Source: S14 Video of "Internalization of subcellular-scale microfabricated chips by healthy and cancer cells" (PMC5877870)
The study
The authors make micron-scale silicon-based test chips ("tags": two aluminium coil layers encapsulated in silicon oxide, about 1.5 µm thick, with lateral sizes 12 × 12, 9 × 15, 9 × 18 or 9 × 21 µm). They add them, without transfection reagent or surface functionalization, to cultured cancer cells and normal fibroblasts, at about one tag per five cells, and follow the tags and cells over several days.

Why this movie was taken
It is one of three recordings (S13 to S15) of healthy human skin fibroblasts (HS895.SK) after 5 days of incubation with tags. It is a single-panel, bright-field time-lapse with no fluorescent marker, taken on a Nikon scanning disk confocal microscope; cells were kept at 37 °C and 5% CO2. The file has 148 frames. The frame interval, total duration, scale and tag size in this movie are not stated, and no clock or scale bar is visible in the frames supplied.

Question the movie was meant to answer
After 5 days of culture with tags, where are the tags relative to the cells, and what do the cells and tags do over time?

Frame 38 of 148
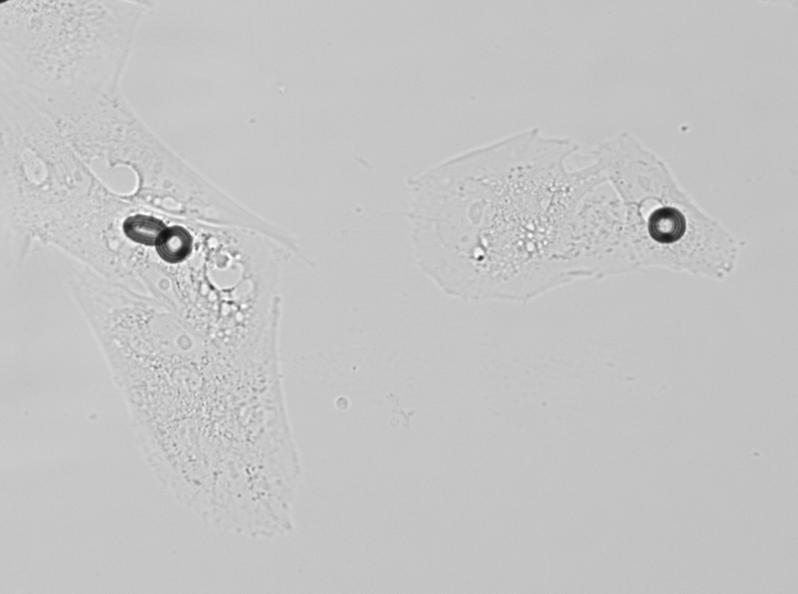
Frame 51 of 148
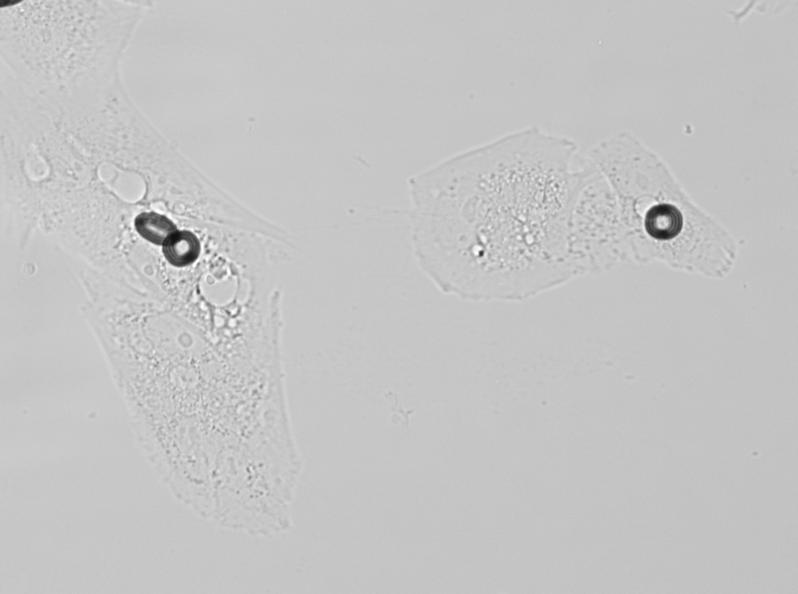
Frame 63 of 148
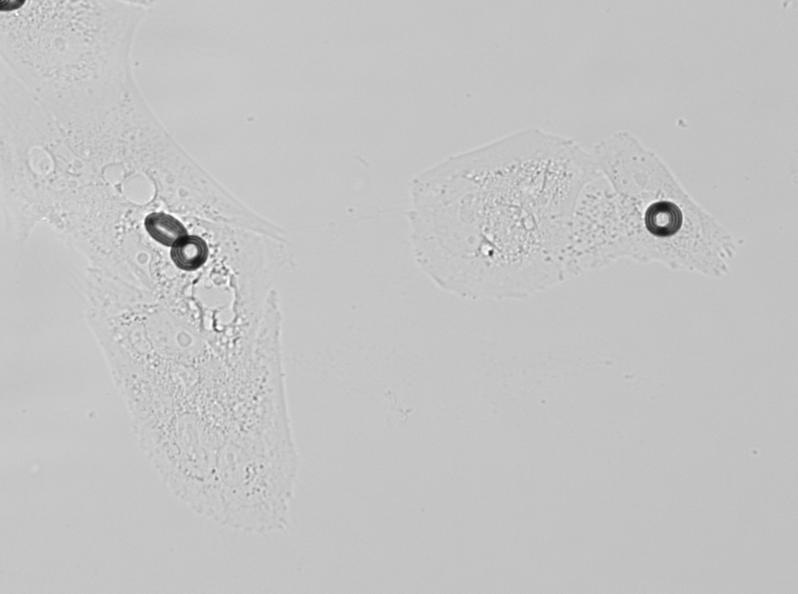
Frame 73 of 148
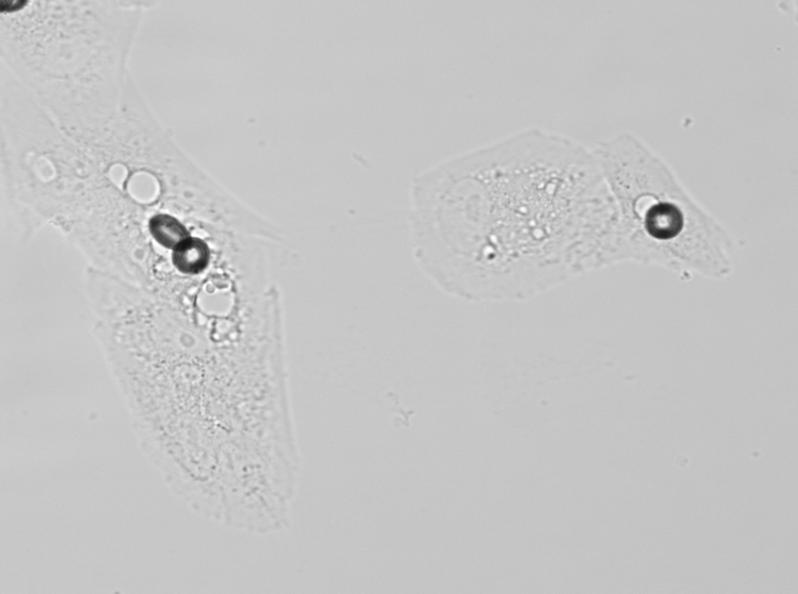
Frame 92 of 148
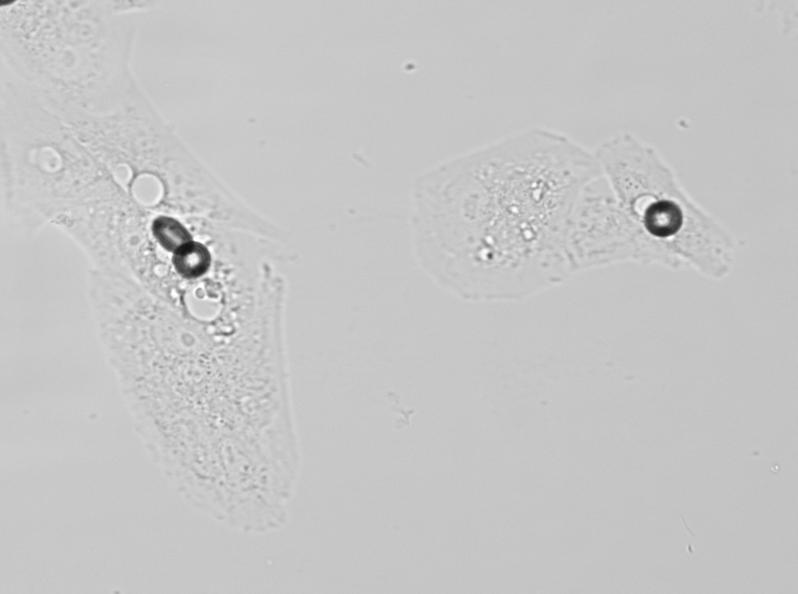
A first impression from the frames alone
Tags, vacuoles and nucleolus circulate in the same sense around the pair, like a slow swirl. The notes treat these motions separately and find it odd that the large vacuole moves opposite to the upper vacuoles. Opposite directions on opposite sides are what rotation gives. From about frame 34 to 92 the pair's axis turns clockwise as displayed, the upper vacuoles slide one way over it, the large vacuole slides the other way beneath it, and the nucleolus on the third side moves up past it. Other work shows that actomyosin cortex and dynein-driven nuclear positioning can rotate cell contents. That a rigid cargo pair turns with such a flow, or seeds it, is my inference. The upper vacuoles may belong to a neighbouring cell, so the coupling could cross a border. The pair's turning levels off near frame 130.

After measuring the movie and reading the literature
Cell contents slowly swirl around swallowed microchips
In one skin fibroblast holding two swallowed microchips, nearby granules, a vacuole and the nucleolus turn the same way as the chips for several hours, much like the rotation of nucleus and cytoplasm known in other cultured cells; whether the chips matter is untested.

In one fibroblast that has held two microchips for five days, part of the cell interior turns. It is one cell, at 1 of 2 tag sites measured in this movie, and no test of cause is possible: there is no label and no inhibitor.

What is seen. The pair's axis turns clockwise from 25° at frame 37 to 72° at frame 133, while substrate specks shift about 3 px. Around the pair centre the nucleolus moves 104° and the lower vacuole 42° by frame 92. Granules between the landmarks move tangentially on all four sides. With the tags left out, frames 34-112 give 4.4° per 12 frames (CI 3.5-5.3), averaged strain a tenth of that; a synthetic 2° turn reads 1.94°. The lower cell and the right-hand tag show none. This is neither drift nor simple shear.

What went against the claim. The upper vacuole barely takes part, 8°, and reverses later. The moving nucleolus lies in the tag-holding cell, not the lower fibroblast. The swirl has gone by frames 112-130 while the pair still turns at 8° per 12 frames, and their increments correlate at only 0.32. Single-window centres wander by tens of pixels.

A giant clear vacuole beside the tags disappears at frames 20-22. I had linked the onset to it. A finer test did not resolve the onset, and control areas were then non-zero. The order remains suggestive only.

Other movies do not settle a role for tags. Leaving tags out, rotation beats strain in one of three windows at both tagged S13 regions, in none of three regions in and around the tagged cell of S15, and in none of three other cells. S13 cells are migrating, so whole-cell turning is mixed in. S15's long tag turns by tens of degrees without such flow. This neither shows nor excludes a link with tags.

The likeliest account is ordinary nuclear and perinuclear rotation or repositioning. In Caco-2 cells nucleus and cytoplasm circulate together under actomyosin, about ten times faster. Against it, clear tag-free cells here show no matching swirl. Passive resettling after the vacuole's loss is the main rival.

The source paper's S9 figure shows this cell at four times up to 3 h, without comment on rotation in the passages read; two more fibroblast figures add nothing. The swirl is real, local and transient. Its kind is known; only the setting is new.

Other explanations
1. Passive resettling after the giant vacuole beside the tags disappears at frames 20-22: about 25%. For: it precedes the clear swirl, and the swirl slows over time. Against: rate peaks 30-40 frames later (frames 49-64, overlapping CIs), low net strain, and onset timing is unresolved.
2. Tags, or the vacuoles around them, promote the swirl: about 10%. For: across movies, windows with rotation above strain occur only at tagged sites (the pair here and 2 S13 regions; none in the tag-free S13/S15 cells), far too few to test. Against: no swirl at the right-hand tag; swirl stops while the pair still turns; S15's long tag turns by tens of degrees with no rotation above strain around it.
3. Shear between overlapping cells: about 3%. For: upper vacuoles may lie in a neighbour; S13 motion is partly shear. Against: simple shear would give strain equal to rotation; here averaged strain is about a tenth.
4. Drift, focus or decoding artefact: about 2% for frames 34-112 (drift removed, null neighbours, synthetic recovered). Focus does cycle. Before frame 34 an artefact is not excluded.

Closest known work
PMC12387757 (passages opened), nearest: isolated Caco-2 cells, nucleus rotates clockwise at about 50°/h with cytoplasm circulating the same way, driven by dorsal concentric actomyosin; dorsal beads turn too. Same: hours-long co-rotation. Different: epithelial, persistent, chiral; here about 2-7°/h if 5 min per frame, transient, fibroblast, large cargo near the centre. What is left as new: only the setting, a chip-loaded fibroblast.
PMC9512794 (passages opened): two-particle sensors in macrophage phagosomes report translation and rotation. Same: an internal cargo pair reports turning. Different: 1 µm cargo; no cell-scale swirl in the passages read.
PMC8446022 and PMC7279308 (search openings only, not opened): internalised silicon chips, no swirl in the openings.
Nuclear rotation in fibroblasts is classical from memory; my searches did not retrieve it.

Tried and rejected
Onset at the vacuole's loss: first fit favoured it, the finer test with controls did not resolve it, so withdrawn. Upper vacuoles and the lower cell's nucleolus as partners: rejected. Strong counter-rotation in the right-hand cell (local peak -25°): only -1.6°/12 frames with bootstrap. S13 rotations of -5.6 and +3.8°/12 frames fell with tags excluded and beat strain in one window each. S15 top pair -4.0°/12 frames in frames 16-46 does not beat strain 3.7. Tag-free S13 cell rotates -1.5 (CI -2.2 to -0.95) but does not beat strain. A template track of the upper vacuole slipped after frame 114 and was redone.

